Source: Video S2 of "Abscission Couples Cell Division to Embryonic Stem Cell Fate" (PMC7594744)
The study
The authors use mouse embryonic stem (ES) cells in culture to ask whether and how cell division is linked to exit from naive pluripotency, the state in which the cells can still give rise to all cell types of the organism. They follow single cells and their daughters by live imaging.

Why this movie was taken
It belongs to a part of the study on how ES cells divide and whether the geometry of division matters for daughter cell fate. A naive ES cell is confined inside a PDMS microchannel 8 µm × 5 µm in cross-section. Red is H2B-RFP, which labels DNA; cyan is CellMask far-red dye, which labels the plasma membrane. Single panel, spinning-disk confocal, one Z plane, one frame every 5 min, no printed clock. The caption says the video starts at metaphase. More than one red-labelled object is in view in the first frame, and the caption does not say which is the dividing cell. Scale bar 10 µm.

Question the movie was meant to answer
How does an ES cell divide when confined in a narrow channel, and how do its two daughters compare?

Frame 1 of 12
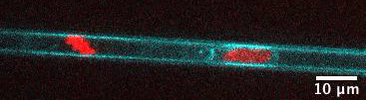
A naive mouse ES cell in this channel has had to trade its rounded shape for a long cylinder, and it appears to be in metaphase. H2B-RFP shows its chromosomes packed into a compact, bright, sharp-edged plate with no nuclear outline. The second cell is most likely in interphase: its H2B-RFP is dimmer and fills a smooth oval nucleus stretched along the channel, with membrane across the channel near both ends.

Animal cells normally round up at mitosis, giving the spindle room to align chromosomes and find the cell centre. Signals from the spindle then place an actomyosin ring between the separating chromosome sets. Here the walls block rounding across the channel. The plate lies oblique and, at roughly 8–9 µm long, exceeds the visible channel width of about 5 µm, so tilting is probably how it fits. The spindle, unlabelled, would then also be tilted, unless it turns before anaphase.

CellMask lines both walls along the whole view, perhaps partly as dye on the PDMS, so I cannot place the dividing cell's ends with confidence. The experiment therefore asks whether a spindle denied normal geometry still segregates chromosomes along the channel, and whether the cut yields daughters matched in size and DNA.

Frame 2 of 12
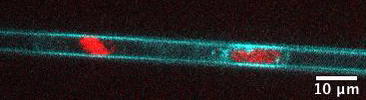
The dividing cell still holds its chromosomes as one mass five minutes on, so sister separation is not visible yet. The H2B-RFP plate remains oblique and spans wall to wall, but it has thickened along the channel from roughly 4 to 5 µm at mid-height. This could be the first, unresolved step of anaphase, or a metaphase plate turning or loosening within the single optical plane. Its persistent tilt suggests that the spindle has not straightened along the channel.

The plate has shifted about 3 µm toward the second cell, whose nucleus and far membrane have moved about 2 µm the same way. Stage drift or whole-cell sliding could explain the shared part, because the uniform walls give no reference along the channel.

The second nucleus has become patchy and notched, with CellMask-rich spots and folds around it. Confinement may be deforming it, or its chromatin may be starting to condense; one frame cannot separate these, and my interphase call is now less secure.

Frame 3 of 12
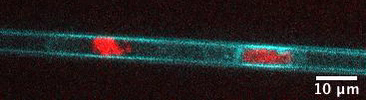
The dividing cell still has not separated its sister chromatids ten minutes in, so the thickening in the last frame was probably not anaphase under way: once sisters let go, they usually part within minutes. The H2B-RFP mass remains one wall-to-wall block, slightly broader along the channel and less plate-like. Its chromosomes may be loosely aligned, or the plate may be turning through the single optical plane.

A small, dimmer H2B-RFP fragment now stands just off the side facing the second cell, where only a faint trace lay before. It could be a chromosome not fully captured or aligned. If so, the spindle checkpoint could be delaying anaphase, but an out-of-focus edge of the plate would look similar.

The second cell's nucleus remains dimmer and elongated, its notch now near the far end. That favours deformation over mitotic entry. Both cells shifted about 3 µm together, consistent with drift or joint sliding.

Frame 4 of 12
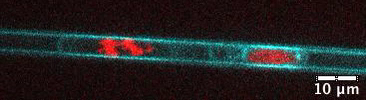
The dividing cell has entered anaphase: its H2B-RFP mass has split into two bright sets about 6 µm apart along the channel. Sister cohesion must have been cut by separase since the last frame, letting the spindle pull the sets apart along the only free axis. The sets are not parallel. They sit closer at one wall, with faint signal between them, perhaps lagging chromatin or blur.

The dim fragment still sits outside the set nearer the second cell, and a smaller one flanks the other set. If these are unaligned chromosomes, any checkpoint delay did not hold; chromosome arms or out-of-focus chromatin are also possible.

CellMask now shows the likely far end of the cell as a faint membrane about 15 µm from the chromosome midpoint. The other end is ambiguous. A faint band of CellMask haze begins about 13 µm away, and a clearer cross-channel membrane lies about 22 µm away, close to the second nucleus. The first would make the coming cut nearly central, the second off-centre. No furrow is visible yet.

The second nucleus is a smooth oval again, supporting interphase with transient deformation.

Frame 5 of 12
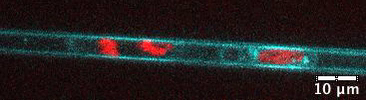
The dividing cell is carrying anaphase further: its sister chromosome sets are now about 11 µm apart, up from 6 µm, averaging roughly 1 µm/min. Only the set nearer the second cell seems to move, but the cross-channel membranes and second nucleus all shifted about 2.5 µm that way. Corrected for this, each set advanced about 2.5 µm outward, so spindle forces look balanced. The far end and the candidate ends on the other side keep their distances from the chromosome midpoint within about 1 µm, so the spindle is probably elongating within a cell that is not lengthening.

The gap holds no obvious H2B-RFP, arguing against a lasting chromatin bridge in this plane. The dim fragment now looks continuous with the hooked tip of the nearer set, so it was probably a poleward chromosome or arm of that set. The other set is compact; this shape difference need not mean unequal DNA.

Still no furrow is visible. The far end lies about 14–15 µm from the midpoint. On the other side, the CellMask haze again peaks about 12 µm away and the clearer membrane stays at 22 µm. If the haze marks the neighbour's cytoplasm, a cut at the midpoint would give similar daughters; if the cell reaches the clearer membrane, they would be unequal.

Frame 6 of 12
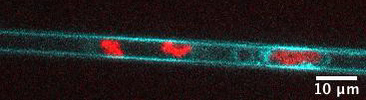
The dividing cell is still driving its chromosomes apart, now in late anaphase: the sets are about 16 µm apart, up from 11 µm, at a steady 1 µm/min. That distance probably reflects spindle elongation, helped by a channel that leaves only one direction free. After subtracting the 3–3.5 µm shift shared with the second cell, each set moved roughly 2–3 µm outward, so the pull still looks balanced.

The dim fragment has merged into the hooked set, making a lost chromosome there less likely. Both sets remain compact and bright, with no sign of chromatin reopening and no H2B-RFP bridge between them in this plane.

CellMask shows no inward bend of either wall between the sets. A furrow may be late, hidden by dye on the PDMS, or closing above or below this plane. The far end membrane has blurred but still lies about 13 µm from the chromosome midpoint. On the other side the CellMask haze starts just beyond the hooked set and peaks about 12 µm out, where it was five minutes ago, although the set has advanced toward it. A boundary that stays put while chromosomes approach is what a cell end would do, so a nearly central cut now looks more likely.

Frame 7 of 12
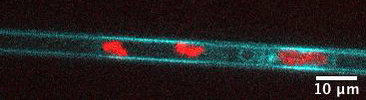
The dividing cell is probably moving from late anaphase into telophase, because chromosome separation is slowing. Its sister sets are now about 18 µm apart, up from 16 µm, or roughly 0.5 µm/min, half the earlier rate. The spindle may be near its full elongation. After subtracting the nearly 2 µm shift shared with the second nucleus, each set advanced only 1–1.5 µm outward, so the movement still looks balanced.

The hooked set has partly filled its notch into a more compact block, probably as chromosome arms gather together. Both sets stay bright, so decondensation is not evident.

The CellMask haze still begins about 12 µm from the chromosome midpoint, close to the mirror position of the far end at about 13 µm. During anaphase the hooked set has closed most of its distance to that haze instead of pushing it ahead. I therefore read the haze more readily as the second cell's membrane-rich cytoplasm, with the dividing cell ending there, than as material cleared from the spindle. No sharp membrane proves it.

No furrow is visible 15 minutes after separation was first seen, later than usual for unconfined mammalian cells, although one closing outside this plane would be missed.

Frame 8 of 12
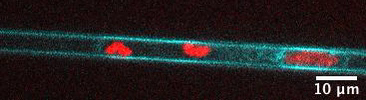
The dividing cell has almost finished moving its chromosomes apart, which fits a spindle near full extension and entry into telophase. The sister sets are about 19 µm apart, only about 1 µm more than five minutes ago, so separation has slowed from 1 to 0.5 to roughly 0.2 µm/min.

Both sets have become shorter, rounded blocks of about 7 µm along the channel, although the one farther from the second cell has a notch facing one wall. Their similar H2B-RFP profiles fit equal DNA shares, but one plane cannot prove it. They remain bright and dense, so nuclear reopening is not yet evident.

The second nucleus moved about 2 µm, farther than the midpoint between the sets, so that cell may slide independently. This weakens my earlier claims of balanced movement, which used it as a reference.

CellMask still shows neither furrow nor membrane between the sets 20 minutes after separation was first seen. Cytokinesis may be delayed by confinement, or hidden outside this plane.

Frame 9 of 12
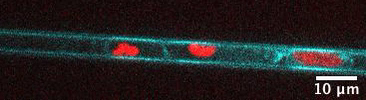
The dividing cell now shows its first sign of cytokinesis: a CellMask line crosses most of the channel between the sister chromosome sets, about 9 µm from each. It was absent five minutes ago, and its central position fits an actomyosin ring placed by the anaphase spindle midzone. The outer walls still show no inward bend, so the furrow may have closed largely above or below this plane, or dye on the PDMS may hide the gap. Whether the daughters are sealed apart is unclear, and they may still share a bridge.

Chromosome separation has stopped, with the sets holding at 18–19 µm, so the spindle has probably finished elongating. Both remain bright and dense, about 7 µm long, with no clear decondensation; one has partly filled its notch.

The far daughter can now be measured: its end membrane lies about 14 µm from the new line. The other daughter has no sharp end in this plane, because CellMask haze starts about 11–12 µm from the line and runs on to the second nucleus. An end at the haze would make the daughters similar; an end beside the second nucleus would make them unequal. Both sets and the second nucleus shifted about 1.5–2 µm together, consistent with drift or joint sliding.

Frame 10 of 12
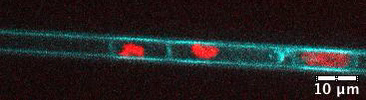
Cytokinesis is advancing: the new partition has become a sharper, brighter CellMask line spanning nearly the whole channel, so the single line of five minutes ago was a real division membrane. This fits an ingressed cleavage membrane, although a narrow intercellular bridge could remain, and one plane cannot show that the daughters are sealed apart.

The partition lies about 9 µm from each chromosome set, and the far daughter's end membrane, now clearer, still lies about 14 µm from it. The other daughter's length depends on where it ends. A bright membrane beside the second nucleus lies about 27 µm away, but the CellMask haze beginning about 11 µm from the partition runs unbroken up to it, as one cell's cytoplasm would. The dye along the walls also brightens and fades to similar distances on both sides of the partition. Together these favour daughters of similar length, with the bright membrane belonging to the second cell, but no line marks the boundary and a longer daughter is not excluded.

The sets are about 18 µm apart, slightly closer if anything, consistent with elongation having ended. Both remain compact and bright, without clear nuclear reopening.

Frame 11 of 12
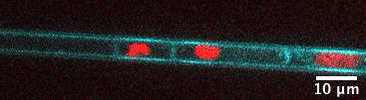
The daughters stay divided by a stable partition, and their chromosome sets are drifting back toward each other. The CellMask partition has persisted wall to wall for a third frame. It lies about 14 µm from the far daughter's end, unchanged within error. On the other side it lies about 11 µm from the start of the CellMask haze and about 28 µm from the membrane beside the second nucleus. The haze edge would give daughters of similar length, the membrane a roughly 1:2 split. I favour the first, but this plane does not show the second daughter's end.

The sets are now about 17 µm apart, down from 18–19 µm two frames ago, each about 0.5 µm nearer the partition. The repeated decrease suggests real recoil, probably as the spindle comes apart and stops holding them outward.

The set nearer the second cell has rounded into a smooth oval, while its sister keeps a notch and looks slightly smaller. Both remain bright and compact, so nuclear reopening is still unproven. Their H2B-RFP signals agree within about 20% in this plane, which fits equal DNA shares without proving them.

The second nucleus moved almost 3 µm, about twice as far as the partition, confirming it as a poor reference.

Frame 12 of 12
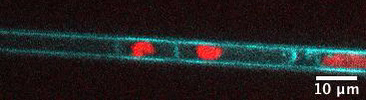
The daughters remain partitioned as their chromosome sets relax inward and round up, as expected in late telophase. The CellMask partition still spans the channel, about 14 µm from the far daughter's end. The other daughter's end is still not drawn by any sharp membrane: haze begins about 9–11 µm from the partition, and the bright membrane beside the second cell lies 28–29 µm away. The daughters are therefore probably similar in length, but a roughly 1:2 split remains possible.

The sets are now about 16–16.5 µm apart, down from 17 µm. This step is near measurement error, but it continues the earlier trend and fits spindle disassembly. The set farther from the second cell has become rounder around its remaining notch, probably as chromosomes gather into a nucleus. Both sets remain bright and similar in size, so decondensation is still unproven 40 minutes after separation was first seen.

Confinement thus allowed chromosome separation along the channel and a cut midway between the sets, and probably close to midway along the cell. Abscission, exact DNA shares and daughter fate remain untested here.

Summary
A naive ES cell confined to a narrow cylinder still segregated its chromosomes along the channel and built a membrane between them. From 0 to 10 min its H2B-RFP chromosomes stayed one oblique, wall-to-wall mass. By 15 min they had split, so separase must have cut sister cohesion. The spindle, unlabelled here, then presumably drove the sets apart: they stood about 6 µm apart at 15 min, 16 µm at 25 min and 18–19 µm at 35–40 min. An outlying fragment rejoined one set.

At 40 min a CellMask line appeared midway between the sets, where a spindle midzone would place the actomyosin ring. It strengthened and persisted to 55 min. Meanwhile the sets relaxed to about 16–16.5 µm apart and rounded up, consistent with spindle disassembly. They stayed bright and compact, so nuclear reopening was not seen. The neighbouring cell kept an elongated, repeatedly deformed nucleus, most likely in interphase.

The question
Partly answered. The cell divides along the channel (anaphase in frames 4–8) and is partitioned midway between its chromosome sets (frames 9–12). The daughters receive H2B-RFP masses that agree within about 20% in this plane. They are probably similar in length, but this is less secure.

The far daughter is about 14 µm long. The other has no sharp end in this plane. Before and during anaphase, CellMask haze began or peaked roughly 12–14 µm from the chromosomes in most frames, near the mirror position of the far end, and did not retreat as the chromosomes approached. I read it as the neighbour's cytoplasm, which also gives the two parent cells similar lengths, near 30 µm. If the cell instead reached the bright membrane beside the neighbour's nucleus, the split would be about 14 versus 28 µm. Isolated ES cells outside channels are reported to divide fairly symmetrically, unlike many in colonies (PMC8349555). One plane measures neither volume nor DNA, and daughter fate was not followed.

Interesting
1. The partition appeared about 25 min after separation was first seen, without visible wall indentation. Confinement may slow the ring, or the furrow may close from outside this plane. The delay is moderately sure, its cause unknown. Z-stacks with labelled myosin, in channels of several widths, would test this.

2. The sets reached almost 19 µm apart, then drew about 2.5 µm closer. A long cell may permit extra spindle elongation, with recoil when microtubules disassemble. The distances are fairly sure, the mechanism a guess. Imaging tubulin and cutting the midzone by laser would test it.

3. Both cells moved roughly 24 µm toward the second cell's side, along the tilted channel, while the walls kept their positions across it. Simple stage drift would need to follow the channel's axis, so sliding, migration or fluid flow seems likelier. I am moderately sure; fiducial marks on the PDMS, beads in the medium and myosin inhibition would separate these.

